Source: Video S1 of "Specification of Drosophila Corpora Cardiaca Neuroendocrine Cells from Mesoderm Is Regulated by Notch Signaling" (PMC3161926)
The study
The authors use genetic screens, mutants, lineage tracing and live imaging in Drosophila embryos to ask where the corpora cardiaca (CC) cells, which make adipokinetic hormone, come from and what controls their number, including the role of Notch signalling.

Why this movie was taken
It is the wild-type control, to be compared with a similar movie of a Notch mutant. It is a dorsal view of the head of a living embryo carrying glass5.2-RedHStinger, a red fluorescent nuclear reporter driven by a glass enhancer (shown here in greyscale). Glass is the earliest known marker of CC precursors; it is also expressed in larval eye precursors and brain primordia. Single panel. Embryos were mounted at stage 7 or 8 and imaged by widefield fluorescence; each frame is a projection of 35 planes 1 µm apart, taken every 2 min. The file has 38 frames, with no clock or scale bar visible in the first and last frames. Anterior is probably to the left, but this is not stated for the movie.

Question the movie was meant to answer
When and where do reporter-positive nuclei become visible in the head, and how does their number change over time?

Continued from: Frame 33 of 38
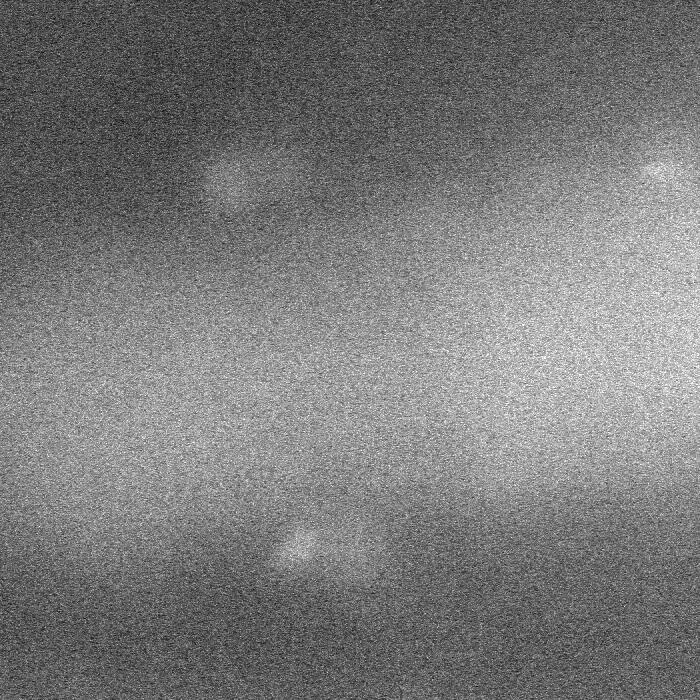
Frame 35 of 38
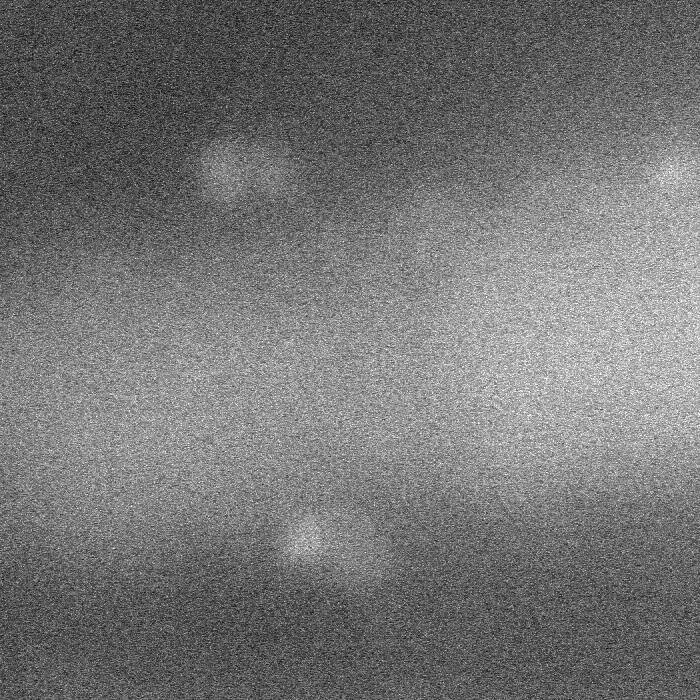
The weaker group gains the most over these four minutes: its brightest part rises by about a third, its total signal rises too, and its forward lobe is now about as bright as the forward subgroup across the midline. Reporter is probably still accumulating there, though better visibility may help, since mature protein seldom builds up this fast. Its two lobes become easier to resolve, and the rear one moves level with the forward one. This strengthens the case for paired subgroups in both primordia without showing that any new cell has switched on glass.

The rear cells of the stronger pair remain a broad, dim disc. A dim gap reappears after two minutes, but by the current frame the disc partly wraps the bright forward subgroup again. No daughter nuclei condense. The haze has now lasted at least six minutes. In cycle-14 ectoderm, about 7.5 minutes separate nuclear envelope breakdown from cytokinesis at 21 °C (PMC11165716), and reporter must then be imported into the new nuclei, so mitosis is still compatible. Spread-out or deeper cells remain alternatives, but the disc hasn't lost total signal and its neighbour stays sharp.

Both groups first shift together with the embryo, then partly return, so directed migration still lacks support.

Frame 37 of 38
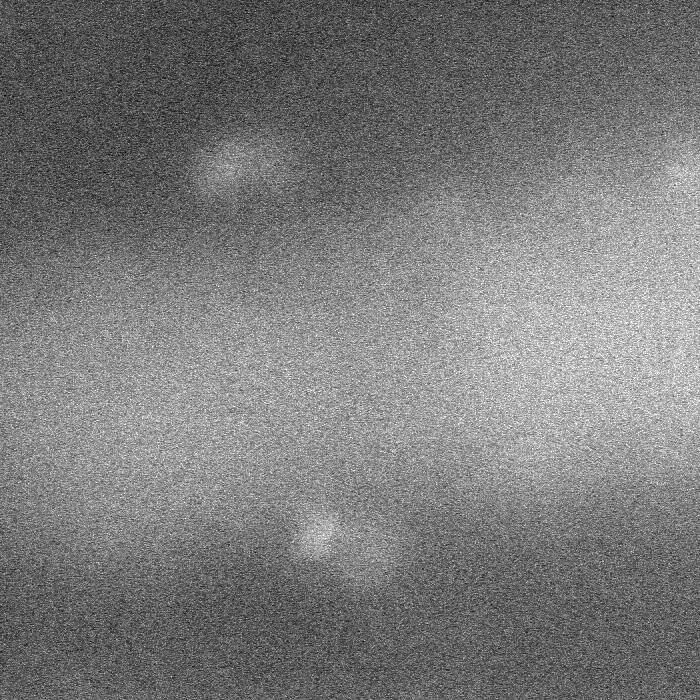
The rear cells of the stronger pair remain a separate, diffuse part of the primordium, and the frames don't yet decide between dividing and spread-out cells. A dim gap again sets them off from the bright forward subgroup after two minutes, and it narrows but persists into the current frame as they stay a broad, even disc. Their haze has now lasted about ten minutes without daughter nuclei condensing. That is longer than nuclear envelope breakdown to cytokinesis in other fly embryonic cells, but re-import of reporter adds time. In this study's Notch mutant movie, labelled nuclei turn into a similar haze for about 10–12 minutes before several small bright nuclei appear, so this duration doesn't rule mitosis out.

On the other flank, the two lobes are less clearly separated and merge into an arch, although the group as a whole doesn't dim and is, if anything, slightly brighter. The blurring is therefore a change in arrangement or viewing angle, not a loss of reporter. The small rear spot on that side fades and continues to slip backward, which may carry it out of good view.

The stronger pair drifts slightly backward, if anterior is to the left, while its counterpart does not; local tissue deformation or a small rotation could explain this. No new labelled cells are evident.

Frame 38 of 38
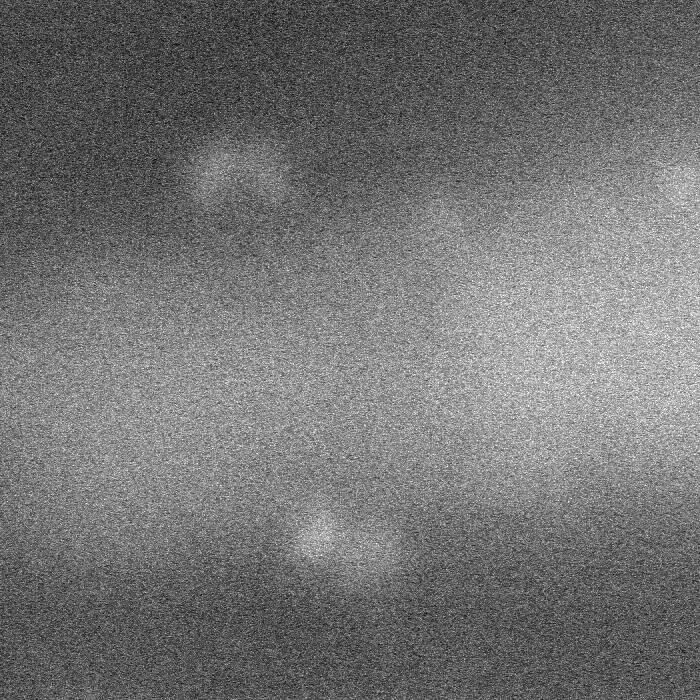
Both glass-positive primordia end the movie as paired, two-part groups, with no secure sign that more cells have turned on the reporter in these last two minutes. On the flank that was weaker at the start, the forward lobe loses its bright core and both lobes become limbs of more similar brightness, joined on their outer side into an arch open toward the midline. Its total signal doesn't fall, so an arc of several nuclei, or a small change of tilt, fits better than loss of reporter. The group and the nearby yolk edge also shift slightly inward. A very faint bump at the yolk edge behind this group is a little clearer now, but could be the yolk's own outline.

On the other flank, the forward subgroup stays compact and barely moves, while the rear disc sits closer against it, brightens slightly, and the gap partly fills. The disc still shows no condensed daughter nuclei after about twelve minutes. The movie stops before this can be settled: cells in a prolonged mitosis or rebuilding their nuclei, and cells spread out in the tissue, would both fit.

Over about 74 minutes, reporter built up at two separate bilateral sites, each later showing two subgroups, and the initially weaker side drew level in peak brightness. The movie doesn't resolve how many nuclei they contain, or whether they are CC, eye or brain precursors.

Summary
Corpora cardiaca (CC) precursors are set apart early in the embryonic head. This movie follows activity of the glass enhancer, which also marks eye and brain primordia, through a nuclear protein that must mature before it shines. At 0 min one faint patch was visible on one flank of the head, with a barely detectable partner across the midline. The stronger patch became brighter and more compact by 16 min, probably through reporter accumulation. Its partner was convincing by 24 min and roughly doubled in signal between 30 and 40 min, so the enhancer is probably active in paired primordia.

The stronger cluster split into two subgroups at about 52 min, and the weaker group resolved into two by about 60 min. The stronger side's total signal stayed about constant as it split, so existing reporter was divided between two places, as expected from a division or from separating nuclei. From 62 min its rear subgroup became a diffuse disc, keeping its total signal, and it hadn't condensed into daughter nuclei by 74 min. Mitosis and spreading cells both remain possible; depth alone fits less well, because images combine 35 planes and the neighbour stayed sharp.

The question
The movie answers this partly. Reporter signal appears at two bilateral sites beside the yolk in the head: both are already present at frame 1, one very faintly, and the second becomes convincing by frame 13 (24 min). Expression may therefore precede the movie, and maturation delays visibility further. Each site goes from one patch to two subgroups (frames 27 and 31), and frame 38 still shows both pairs. Other work derives the CC from a pair of precursors at stage 10 (PMC8733639), so one labelled site per side dividing into two would fit, but blur prevents counting nuclei and the movie doesn't identify the cells as CC precursors. The study's Notch mutant movie shows at least four labelled bodies on one side by frame 27 and many small nuclei by frame 38. That points to more labelled cells without Notch, but the embryos' orientation and perhaps stage differ, so one pair of movies doesn't measure this.

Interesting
The stronger flank led at first, about three to one in peak brightness at 24 min, but the other side drew level by about 68 min. Its cells could activate glass later, or lie deeper or tilted away at first (low confidence in real asymmetry). Imaging many embryos from both sides, or by light sheet, would test this.

The groups ended nearly a fifth closer together than at the start, in a slow trend beneath the two-minute swings, with the stronger one further back and the weaker one further forward. Head tissue may converge, but slow roll and in-plane rotation could mimic it (moderate confidence in the narrowing, low in its cause). Tracking against a ubiquitous membrane marker would separate these.

A small spot well behind the weaker group emerged by frame 28 and was blurred in frame 38. It slipped steadily backward, away from both groups. It could be another glass-positive cell or autofluorescent material (low confidence). Imaging embryos without the reporter, and staining for Glass with CC and brain markers, would distinguish these.

